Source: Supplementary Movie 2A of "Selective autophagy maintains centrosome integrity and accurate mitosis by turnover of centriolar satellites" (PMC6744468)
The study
The authors use siRNA to deplete proteins needed for autophagy, such as ULK1 (an upstream regulator) or ATG7 (a more downstream factor), in cultured human U2OS osteosarcoma cells, and examine centrosomes, spindles and chromosomes by fixed and live imaging.

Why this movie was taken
It is part of the live imaging of mitosis in depleted cells, for comparison with control siRNA cells. This cell was treated with ULK1 siRNA (label siULK1). It stably expresses mRFP-α-tubulin (red, microtubules) and histone H2B-GFP (green, chromatin). Single panel, both colours merged. According to the methods, frames are deconvolved projections of widefield z-stacks taken with a 40× objective every 5 min, with imaging starting 48 h after the first siRNA treatment. The printed clock is in minutes relative to nuclear envelope breakdown (0 min) and runs from −5 to 220 min. Scale bar 10 µm.

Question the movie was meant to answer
How do the microtubules and the chromatin behave over time, before and after nuclear envelope breakdown, in a cell depleted of ULK1?

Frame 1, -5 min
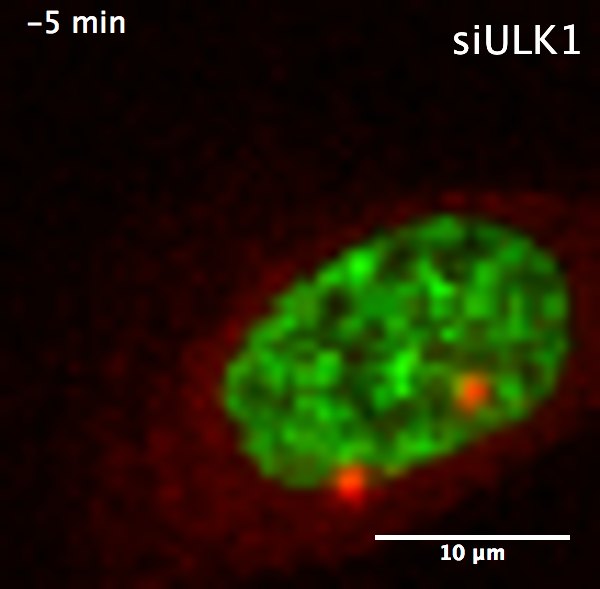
This U2OS cell is in late prophase, about to turn its interphase microtubule array into a spindle. Normally two centrosomes, duplicated once in the preceding cycle, nucleate microtubules through γ-tubulin and move apart, pushed largely by the kinesin Eg5. After the nuclear envelope breaks down, their microtubules capture kinetochores and align the chromosomes, and the spindle checkpoint delays anaphase until attachment is complete. ULK1 is a kinase that helps start autophagy, so depleting it asks whether dividing cells need that pathway, for example to keep centrosomes, and therefore spindle poles, intact and two in number.

mRFP-α-tubulin is concentrated in two compact foci about 8 µm apart, so the centrosomes have already separated and are probably nucleating strongly as they mature; the rest of the tubulin is a faint cytoplasmic haze. One focus sits at the nuclear edge, and the other overlaps the nucleus, presumably above or below it in this projection. H2B-GFP chromatin is clumped but still fills a smooth oval, consistent with condensation under way inside an intact envelope. Two poles is the normal number, so no defect shows yet, although tubulin foci cannot reveal the centrioles or pericentriolar material inside them.

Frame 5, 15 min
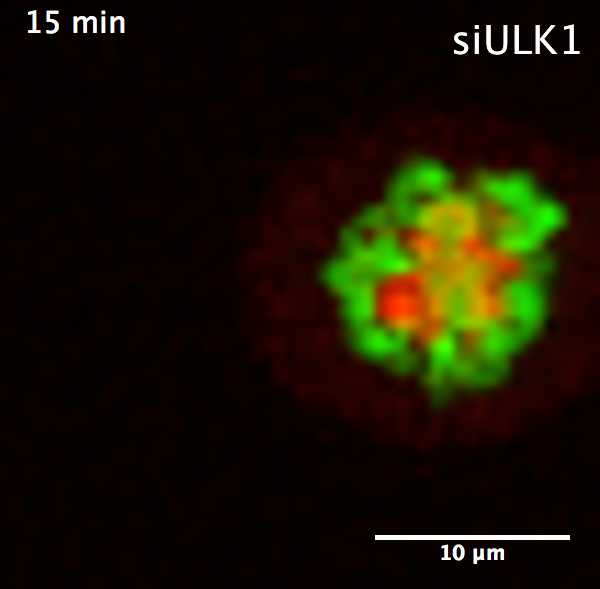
The cell has broken down its nuclear envelope and entered prometaphase, with microtubules now engaging the chromosomes. At 0 min the smooth nuclear outline gives way to separate H2B-GFP threads, and tubulin signal appears among them. Most of the gathering is quick: the chromatin draws in from an oval about 17 µm long to about 13 µm by 5 min, and by 15 min it is a rough ring of 12 to 13 µm around a tubulin-rich centre. In other human cells such a rosette forms as kinetochores attach along the early spindle while chromosome arms are pushed outward. The cytoplasm also rounds up by 5 min, as expected in mitosis; its tubulin looks fainter beside the spindle, but each frame appears scaled to its own brightest point, so a real loss to the spindle is not shown.

Two poles remain distinguishable at 5 min, one compact and the other trailing an arm of tubulin. From 10 min only one is a compact focus; the rest of the tubulin spreads into several short arms. The spindle may simply be tilted, projecting its second pole onto its fibres, or that pole may be poorly focused or splitting. The study's scrambled-siRNA cell already has a narrow plate between two poles at 10 min, but another control cell in the study takes far longer to align, so disorder at 15 min is not yet a ULK1 phenotype.

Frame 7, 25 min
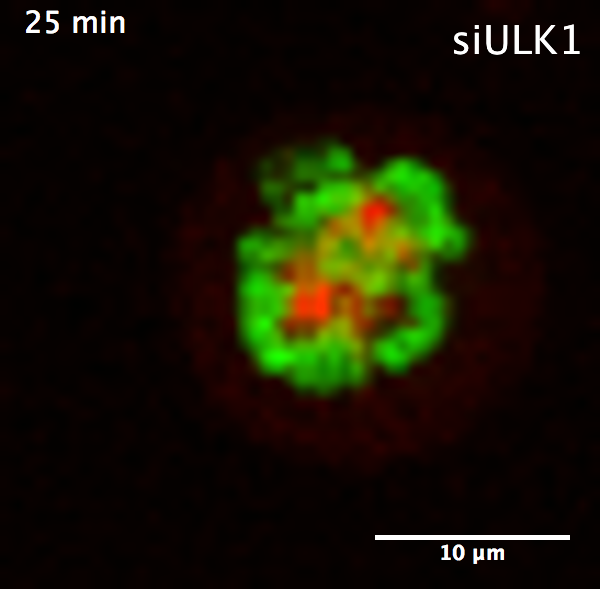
The cell is still in prometaphase and has not gathered its chromosomes into a plate. Its microtubules are concentrating around more than one centre. The focus that stayed compact persists, and tubulin across the chromatin, patchy at 20 min, has gathered into a second focus by 25 min, probably as dynein and NuMA draw minus ends together. These foci lie only about 5.5 µm apart in projection, closer than the nearly 8 µm before envelope breakdown and about half the 10 µm in the scrambled-siRNA control's spindle, so the spindle is either tilted or short. A weaker tubulin patch beside them could be a third pole or just a fibre bundle seen end-on.

H2B-GFP chromatin has become lobed, curving around the foci with some bridging between them. A flat bipolar spindle would instead hold the chromosomes between its poles, so this hints at multipolarity, though a tilted spindle could look similar. Chromatids have not separated, consistent with an active checkpoint. That control cell has held a plate for 15 min by this time, but a second control cell in the study is still aligning, so 25 min alone is not a clear delay.

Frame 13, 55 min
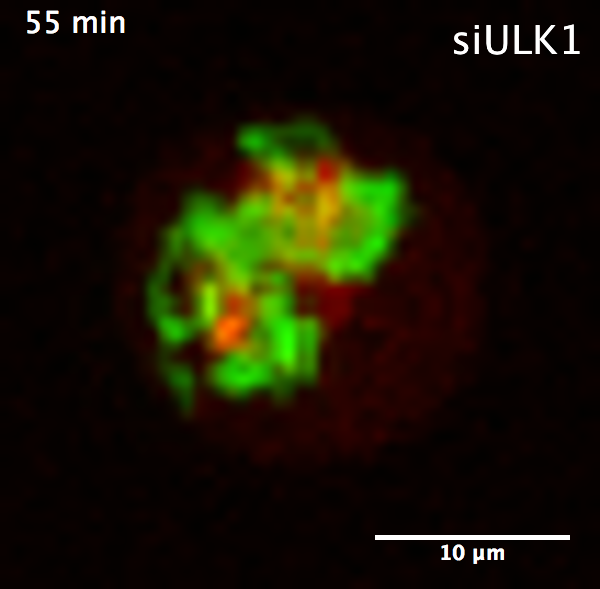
The cell is still held in prometaphase and is building a spindle that looks multipolar. Its two main tubulin foci have moved from about 5.5 to about 8 µm apart in projection, so the spindle is lengthening or lying flatter. The chromosomes have still not formed one plate between them: H2B-GFP curves around the lower focus as an open loop from 30 to 50 min, and by 55 min it forms two lobes, each partly wrapped around a focus and joined by a band of chromatin.

The third tubulin patch is no longer consistently weak. At 35 min it is a compact focus at least as bright as the lower one, about 4 µm from it and nearly 6 µm from the upper one; it then fades, and by 55 min only a faint patch lies in the notch between the lobes. This favours a third pole that gathers microtubules intermittently over a fibre bundle seen end-on, although tubulin alone cannot show whether it contains a centrosome, a centriole fragment or no centriole at all. The upper focus repeatedly spreads into strands, perhaps because its minus ends are poorly gathered.

Chromosomes sharing several poles probably keep correcting faulty attachments, which would sustain the checkpoint. The study's scrambled-siRNA cell enters anaphase between 45 and 50 min, so this cell is now slower than that one, but another control cell divides only at about 90 min.

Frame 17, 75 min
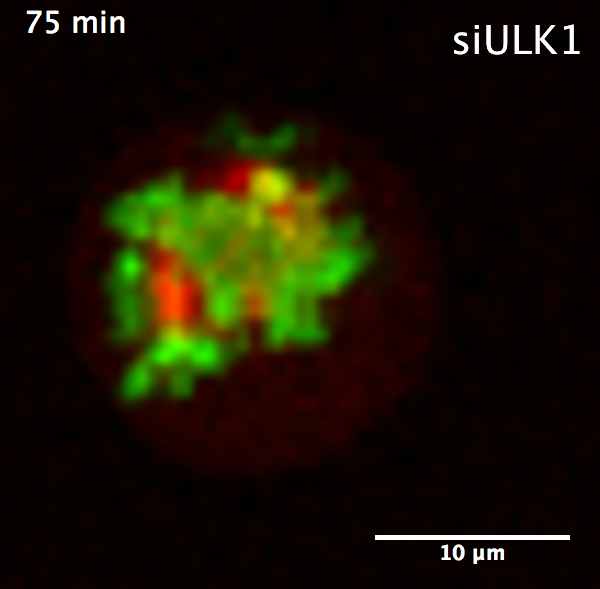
The cell remains in mitosis at 75 min, and its chromosomes are now arranged around probably three microtubule centres. The tubulin in the notch between the chromatin lobes again rivals the main foci at 65 min, but it then forms the end of a thick band running down from the upper pole, so it could be a third pole joined to that one, perhaps recently split from it, or simply the far end of its fibres. At 70 min a fainter patch sits in a pocket between branching arms of H2B-GFP chromatin, which strengthens the case for a third pole. By 75 min it is small and weak again, so it probably gathers microtubules unstably or moves in depth.

The other poles are also poorly focused: the lower one is drawn out into a short bar, and the upper one into an arc over the chromatin. This could reflect splitting or weak gathering of minus ends, and tubulin cannot tell which.

Some chromatin stays outside the upper and lower foci throughout, probably chromosomes that have not congressed. Their unattached or erroneously attached kinetochores could be keeping the checkpoint on; no chromatin masses separate, so anaphase has not begun.

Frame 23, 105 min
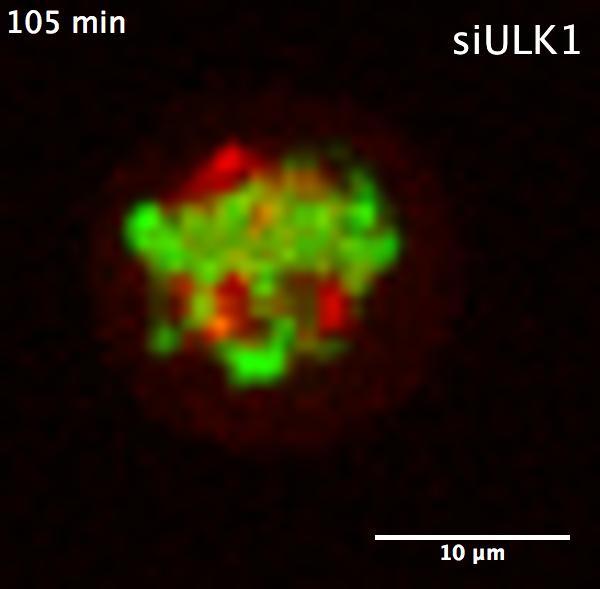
The cell stays arrested before anaphase, and by 105 min its spindle has organised more clearly around three poles. It has now outlasted both of the study's control cells checked here, which began anaphase at about 50 and 90 min. mRFP-α-tubulin forms a cap at the upper pole and a streaky lower pole about 8 µm away. A diffuse patch seen beside the lower pole at 100 min becomes a compact third focus by 105 min, nearly 6 µm from it. This is probably the pole that kept fading in the notch, now better gathered or turned into view, though its identity cannot be traced through every frame. Between 85 and 100 min, a straight microtubule bundle crosses the chromatin below the upper pole.

Most H2B-GFP chromatin now forms a band about 14 µm wide between the upper pole and the lower pair, so many chromosomes are probably pulled from opposite sides. Rotation could also present the band more edge-on. A clump lies between the two lower poles and just beyond the line joining them, so it may be held by both of them or still be uncongressed, and badly attached kinetochores in it could keep the checkpoint active. The chromatin outside the upper pole is last seen at 100 min, so it may have congressed.

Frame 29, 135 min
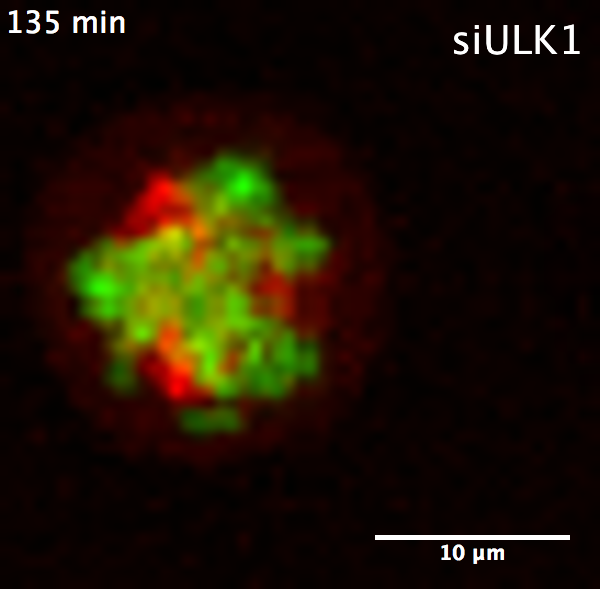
The cell is still arrested before anaphase, and its chromosomes are settling between the three poles as expected for a tripolar spindle. From 110 min the third tubulin focus persists to the side; it matches the other poles at 125 to 130 min, and is weaker at 120 and 135 min. The pole triangle changes shape rather than growing steadily: it opens at 120 to 125 min, when every side is about 8 to 9 µm in projection, then returns by 135 min to sides of about 6.5 to 9 µm, with a total length close to that at 105 min. Rotation or poles shifting along the chromatin could explain this.

A separate lower arm of H2B-GFP chromatin hangs from the band at 115 to 125 min, and by 130 min there are three joined arms, each lying between two poles, with a tubulin bundle running from the upper pole toward the lower one. The clump between the lower poles becomes part of that arm. Sister kinetochores in each arm are probably held by different pole pairs. Small pieces remain near the lower pole and could keep the checkpoint on. No chromatin masses have separated.

At 125 min the cell surface also pushes out a round bulge about 4 to 5 µm across, containing diffuse tubulin but no chromatin. It is gone by 130 min, so it was probably a brief cortical bleb and not a sign of division.

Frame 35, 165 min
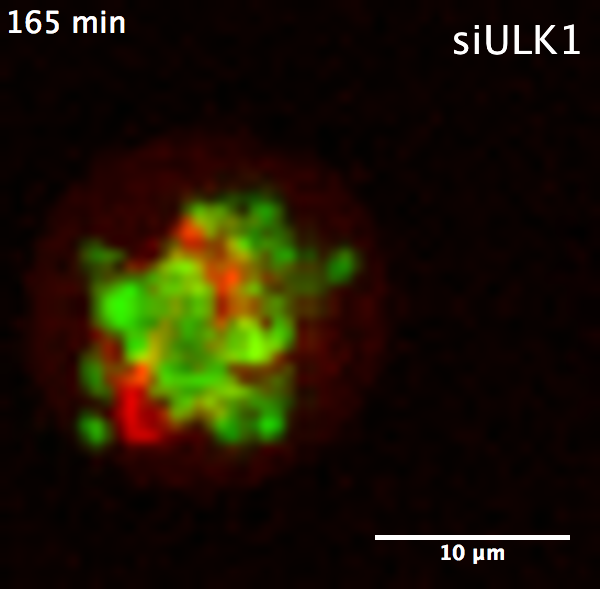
The cell is still arrested before anaphase, now nearly three hours after envelope breakdown, and its tripolar arrangement sharpens, then loses order. Up to 155 min the three-armed H2B-GFP figure persists. The third tubulin focus changes form, spreading into a curved bundle at 145 min and becoming compact at 155 min, when the poles lie about 7 to 10 µm apart, much as at 135 min. By 160 min that focus has broken into patches, and by 165 min none is distinct at the side. Tubulin instead streaks through the chromatin below the upper pole. The third pole has probably rotated into the mass or lost focus again, rather than vanished.

The chromatin arms blur together over the same ten minutes, and one piece now lies apart from the mass on the side where the third pole was. Pieces persist near the lower pole. These could be misattached chromosomes sustaining the checkpoint; cohesion fatigue, known from prolonged arrests, could also scatter chromatids, but this resolution cannot show it. No coordinated poleward separation is visible.

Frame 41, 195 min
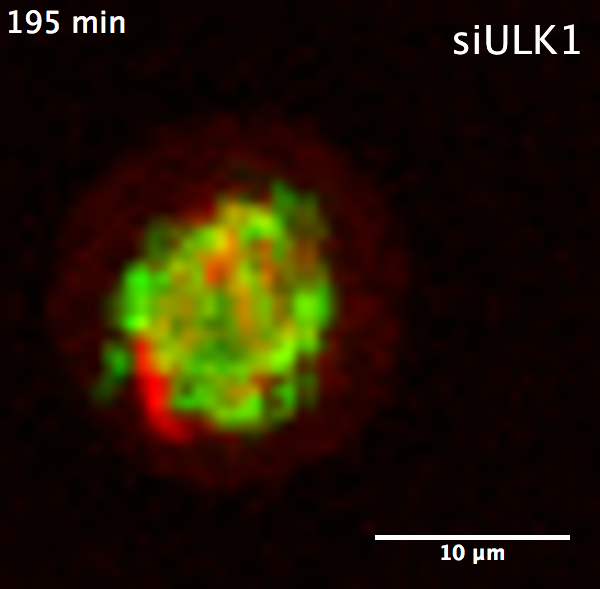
The cell still has not entered anaphase at 195 min, and its three-pole layout returns before most of its poles lose focus. At 175 min mRFP-α-tubulin again marks three sites about 7 to 10 µm apart, close to the earlier triangle, which supports the view that the third pole had only dimmed or turned. It then draws out along the chromatin edge, flickers, and is indistinct by 195 min. The upper pole stays a focused tip at 180 and 185 min, then divides into strands at 190 min and is only a diffuse streak by 195 min. The lower pole stays distinct but becomes a bar about 6 µm long by 195 min, so its microtubules are poorly gathered or seen side-on.

The detached chromosome piece beside the third pole rejoins the mass by about 175 min, so it was probably still held by microtubules. H2B-GFP chromatin then closes into a lumpy ball about 11 by 12 µm, streaked with tubulin. Weaker outward pulling could explain this, as could rotation stacking the arms in projection. A piece beyond the lower pole remains uncongressed, and the chromatin stays condensed, so mitotic exit has not visibly begun.

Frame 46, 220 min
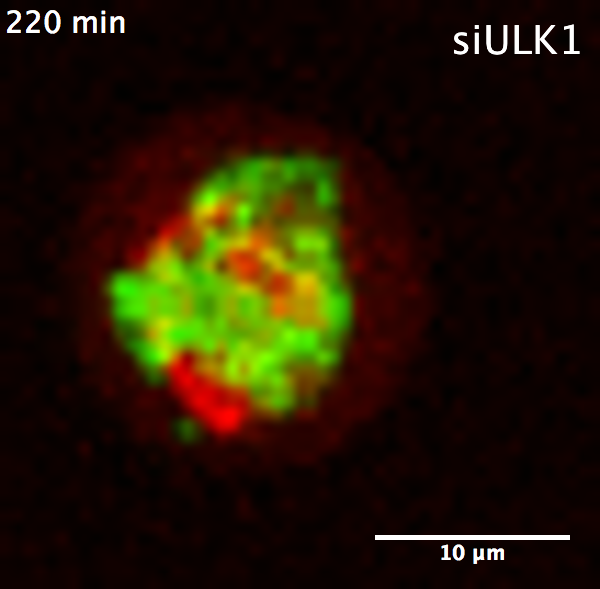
The cell ends the recording at 220 min still arrested before anaphase, with microtubules still gathered at several sites around the chromosomes. The compact ball of 195 min was temporary: by 205 min H2B-GFP chromatin has reopened into lobes with notches between them, so rotation or a brief loss of tension explains it better than collapse. The lower pole fans into a V by 205 to 210 min, and at 220 min it is a wedge about 7 µm long with a bright tip, consistent with loosely gathered minus ends or a splitting pole. The upper pole, scattered from 200 to 210 min, comes back to a tip at 215 min with a thick bundle leading into the mass, and by 220 min both have spread into an arc and patches; three poles can no longer be counted securely.

A small chromatin piece stays beyond the lower pole, possibly helping sustain the checkpoint. Because prophase showed only two foci, the extra pole probably arose by fragmentation or centriole disengagement, or from clustered extra centrosomes that later separated. Losing ULK1 could favour either: silencing Ulk1 in mouse fibroblasts raises the number of cells with three or more centrosomes [PMC5473638]. The study's scrambled-siRNA cell divided from two poles within 50 min, whereas its ATG7-depleted cell also formed three tubulin foci and three chromatin arms and had not divided by 230 min. This supports a link to autophagy, but single cells without centriole markers cannot establish it.

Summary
In a dividing cell, two centrosomes organise microtubules into a bipolar spindle. Kinetochores attach to both poles, and the spindle checkpoint blocks anaphase until every chromosome is held properly. This ULK1-siRNA cell entered mitosis with two mRFP-α-tubulin foci beside an intact nucleus (−5 min). After envelope breakdown its chromatin formed a ring around the microtubules (15 min), then a lobed mass around two foci (25 min). A third tubulin site came and went: weak at 25 min, as bright as the lower pole at 35 min, faint at 55 min, bright but joined to the upper pole at 65 min, and separate and compact by 105 min. From 110 to 155 min three poles were usually recognisable, and from 130 min the H2B-GFP chromatin formed three arms between them, as expected if chromosomes were shared among poles. The cell surface blebbed briefly at 125 min. The layout blurred at 160 to 165 min, returned at 175 min, then became hard to count. Small chromatin pieces often stayed outside the mass, and their faulty attachments probably helped keep the checkpoint on. At 220 min the cell was still round, with condensed chromosomes and no anaphase.

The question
Before envelope breakdown, microtubules converge on two separated foci and chromatin condenses in a smooth nucleus, so no defect shows (−5 min). Afterwards, microtubules gather at two sites and then, intermittently, three, with poorly focused poles (25, 35, 105, 175 and 220 min). The chromatin never forms a stable single plate; it takes up lobes or three arms (55, 130 to 155 min) and does not separate by 220 min. The study's scrambled-siRNA cell, with the same markers, has a plate between two poles about 10 µm apart by 10 min and enters anaphase between 45 and 50 min; a second, slower control divides at about 90 min. This cell therefore has a disordered, probably tripolar spindle and an arrest at least twice as long as either control. An ATG7-depleted cell looks much the same, with three foci, three chromatin arms and no division by 230 min, which points toward autophagy and not ULK1 alone. The answer for ULK1 loss is still partial, because these are single cells, and tubulin cannot show what lies inside the poles.

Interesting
1. The third pole becomes visible only after envelope breakdown, and fluctuates. The spindle may fragment a pole under force, disengage centrioles, or release clustered extra centrosomes. Mitotic delay by itself fragments centrosomes in RPE1 cells, detectably within an hour of arrest [PMC5474744], but here a compact third site already appears at 35 min, so delay is unlikely to be the only cause. Silencing Ulk1 in mouse fibroblasts gives extra centrosomes [PMC5473638], so hidden extras are also plausible. I am fairly sure of the pole, unsure of its origin. Live centrin and pericentrin markers would separate these, as would fixed cells at prophase and late arrest.

2. The cell stays arrested for at least 220 min even after most chromosomes sit between poles. In chromosomally unstable colorectal cancer cells, most multipolar prometaphase spindles are thought to become bipolar before anaphase, which begins on average 31 to 64 min after cell rounding [PMC2719800]; here no lasting two-pole spindle forms. A few badly attached kinetochores may be enough to hold it. The arrest is clear, its cause a guess. Mad1 imaging, an Mps1 inhibitor and longer recording would test it; siRNA-resistant ULK1 rescue in many cells would test ULK1 dependence.

3. One pole widens from a focus into a bar or wedge about 5 to 7 µm long (195 to 220 min). It may be splitting or losing minus-end focusing, although a side-on bundle is possible. My confidence is low. NuMA and γ-tubulin staining with three-dimensional imaging would help.

